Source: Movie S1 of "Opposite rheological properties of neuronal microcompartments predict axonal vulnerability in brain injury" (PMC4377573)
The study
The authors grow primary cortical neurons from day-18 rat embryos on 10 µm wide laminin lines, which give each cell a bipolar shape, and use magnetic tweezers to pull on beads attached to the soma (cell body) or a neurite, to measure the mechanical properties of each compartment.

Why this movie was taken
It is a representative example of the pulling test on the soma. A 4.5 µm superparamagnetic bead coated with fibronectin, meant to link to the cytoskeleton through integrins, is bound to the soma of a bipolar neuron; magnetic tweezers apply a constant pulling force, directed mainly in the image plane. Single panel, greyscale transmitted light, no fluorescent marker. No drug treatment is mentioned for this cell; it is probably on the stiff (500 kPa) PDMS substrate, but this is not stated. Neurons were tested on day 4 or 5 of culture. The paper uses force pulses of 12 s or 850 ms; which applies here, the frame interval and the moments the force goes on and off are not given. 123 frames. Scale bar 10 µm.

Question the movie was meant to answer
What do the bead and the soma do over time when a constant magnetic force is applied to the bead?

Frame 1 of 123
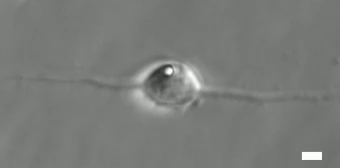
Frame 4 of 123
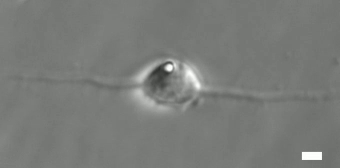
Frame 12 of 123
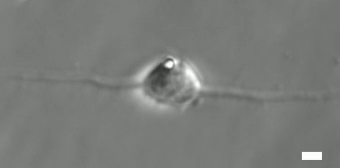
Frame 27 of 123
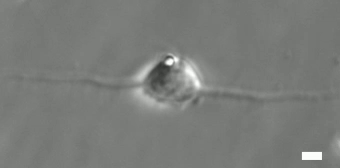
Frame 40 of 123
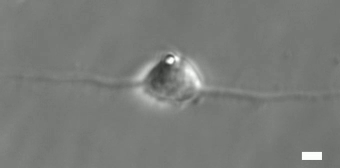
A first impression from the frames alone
The pull displaces the whole cell body, so bead travel mixes soma stretch with give at the anchorage. Seen: the far margin moves about 2.7 µm with the pull while the bead moves just over 6 µm, and it recoils in the same frames as the bead; the neurites show no matching recoil. Inference: the cell body leans, rolls or slides on its base while stretching, and the neurite junctions or basal adhesions act as a second spring. Bead motion read alone as soma compliance would make the soma look softer than it is, which matters when comparing it with a neurite attached along its length.

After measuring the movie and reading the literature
Pulling the bead moves the whole cell body
In the one bright-field movie of a magnetic bead pulling a nerve cell body sideways, the far side of the cell body follows by roughly a third of the bead's travel and springs back with it, so bead travel is not local stretching alone.

Missing or adverse tests come first. No side view exists, so leaning, rolling and basal shear cannot be told apart, and only two soma pulls are available. A check on time course went against my first reading: the two ways of locating the far margin disagree.

What is seen, in one cell: a bead on the soma is pulled 6.25 µm by frame 57, recoils from frame 58 and returns to within about 0.3 µm. The far margin moves too, 1.5-2.5 µm by texture in 3 of 3 columns and 2.5-2.7 µm by halo edge near the bead axis, recoiling in the same frames. Interior texture is intermediate. Three background patches are still to 0.05 px at release, and quiet windows give at most 0.22 µm. The first reader's observation is confirmed, with one correction: the neurite roots do recoil, 0.65 µm left and 0.2 µm right, while six points farther out change by 0.1 µm or less.

What it means is less certain. Graded displacement and recoil confined to the roots fit a soft body, held near its base and poles, that shifts or leans while stretching. Vinculin near both poles in Fig. S6 agrees, though the cell body as a whole carries more vinculin than the neurites. This mechanism is inferred.

Does the anchorage behave as a second spring? Texture says the margin creeps like the bead (exponents 0.387 and 0.394). The halo says it is more viscous (0.526), with its share of bead travel rising to 0.42 and the remaining stretch more solid (0.324). Texture shares also differ between pull (0.31-0.34) and release (0.44-0.50). A separate spring is neither shown nor excluded.

For this cell, subtracting far-margin motion would stiffen the soma about 1.5-1.7-fold; subtracting root motion alone, about 1.2-fold. The paper's average soma-neurite gap is more than six-fold. One cell cannot correct a population mean, but a bias of this size would not close that gap.

In the second soma movie (S4) the far nuclear edge drops at release in 15 of 15 columns, 0.9-2.7 px, against 0.1 px in static patches. That supports shared motion of the nucleus, not the mechanism. In the neurite movie (S2), only the segment near the bead moves.

The paper divides raw bead travel by the soma short axis. I found no discussion of soma motion, although Fig. 4C appears to show it. A known AFM caution about sideways soma movement (PMC3759903) makes this a measured example of a familiar caveat.

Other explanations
1. Second spring at the anchorage with its own, more viscous time course: about 25%, not excluded. For: halo exponent 0.526, rising share. Against: texture exponent 0.387; halo edge is sensitive to focus and brightness.
2. Rigid rolling about the long axis as a main part: about 15%. For: tweezer at 25 degrees to the substrate. Against: vertical displacement gradient 0.22 in the pull. Note the release is more shift-like: gradient 0.072 for a 3.6 px shift, against 0.22 for 6.0 px. Not testable in 2-D.
3. Lasting slip or peeling of adhesions: about 10%. For: rising halo share. Against: bead and halo return.
4. Focus or halo artefact for the main motion: about 5%. For: disagreement of the two margin measures. Against: coherent interior texture, recoil locked to the bead.
5. Stage jump: below 2%; background still at release.
6. Local stretch with a fixed far side: rejected in this cell.
Rivals 1 and 2 overlap with the best explanation, so the figures do not sum to 100%.

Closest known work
Nearest: PMC3759903 (opened, passages), an AFM review that warns of 'lateral movement of the sample' near the edges of a highly curved living soma. Same: the soma moves under the probe and biases the reading. Differs: AFM indentation, no displacement map. Left as new: one measured share (about 0.3-0.4) for a magnetic side pull on a bipolar neuron.
PMC4377573 (source, opened): same movie; motion of the far side not measured or subtracted.
PMC11935143 (opened, passages): bead creep on adherent cells by acoustic waves, bead travel read as cell deformation; no whole-cell shift in the passages read.
PMC7524734 (opened, passages): magnetic twisting on CHO cells, stress reaches chromatin and substrate closeness is considered; no whole-cell shift in the passages read.
Searches were broad and many returned unrelated papers, so absence is weak evidence.

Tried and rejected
Withdrawn after the check: 'one shared time law', 'constant far/bead ratio', and 'exponent unaffected'. Also dropped: the speculation that this explains drug insensitivity of the soma, since nothing here tests it. Rejected for the main motion: stage drift at release, tracker noise. Discarded: halo edge at x = 178. Reported against: x = 186 reads low (1.54 µm); interior point recoils somewhat faster than the bead (0.72 against 0.60 of its recovery at frame 63). In S4 the left particle moved about 4 px with the pull and cannot serve as a fixed marker; static patches shift up to 1.3 px vertically across the pull, so only the release step is used. S4 pixel size not established.

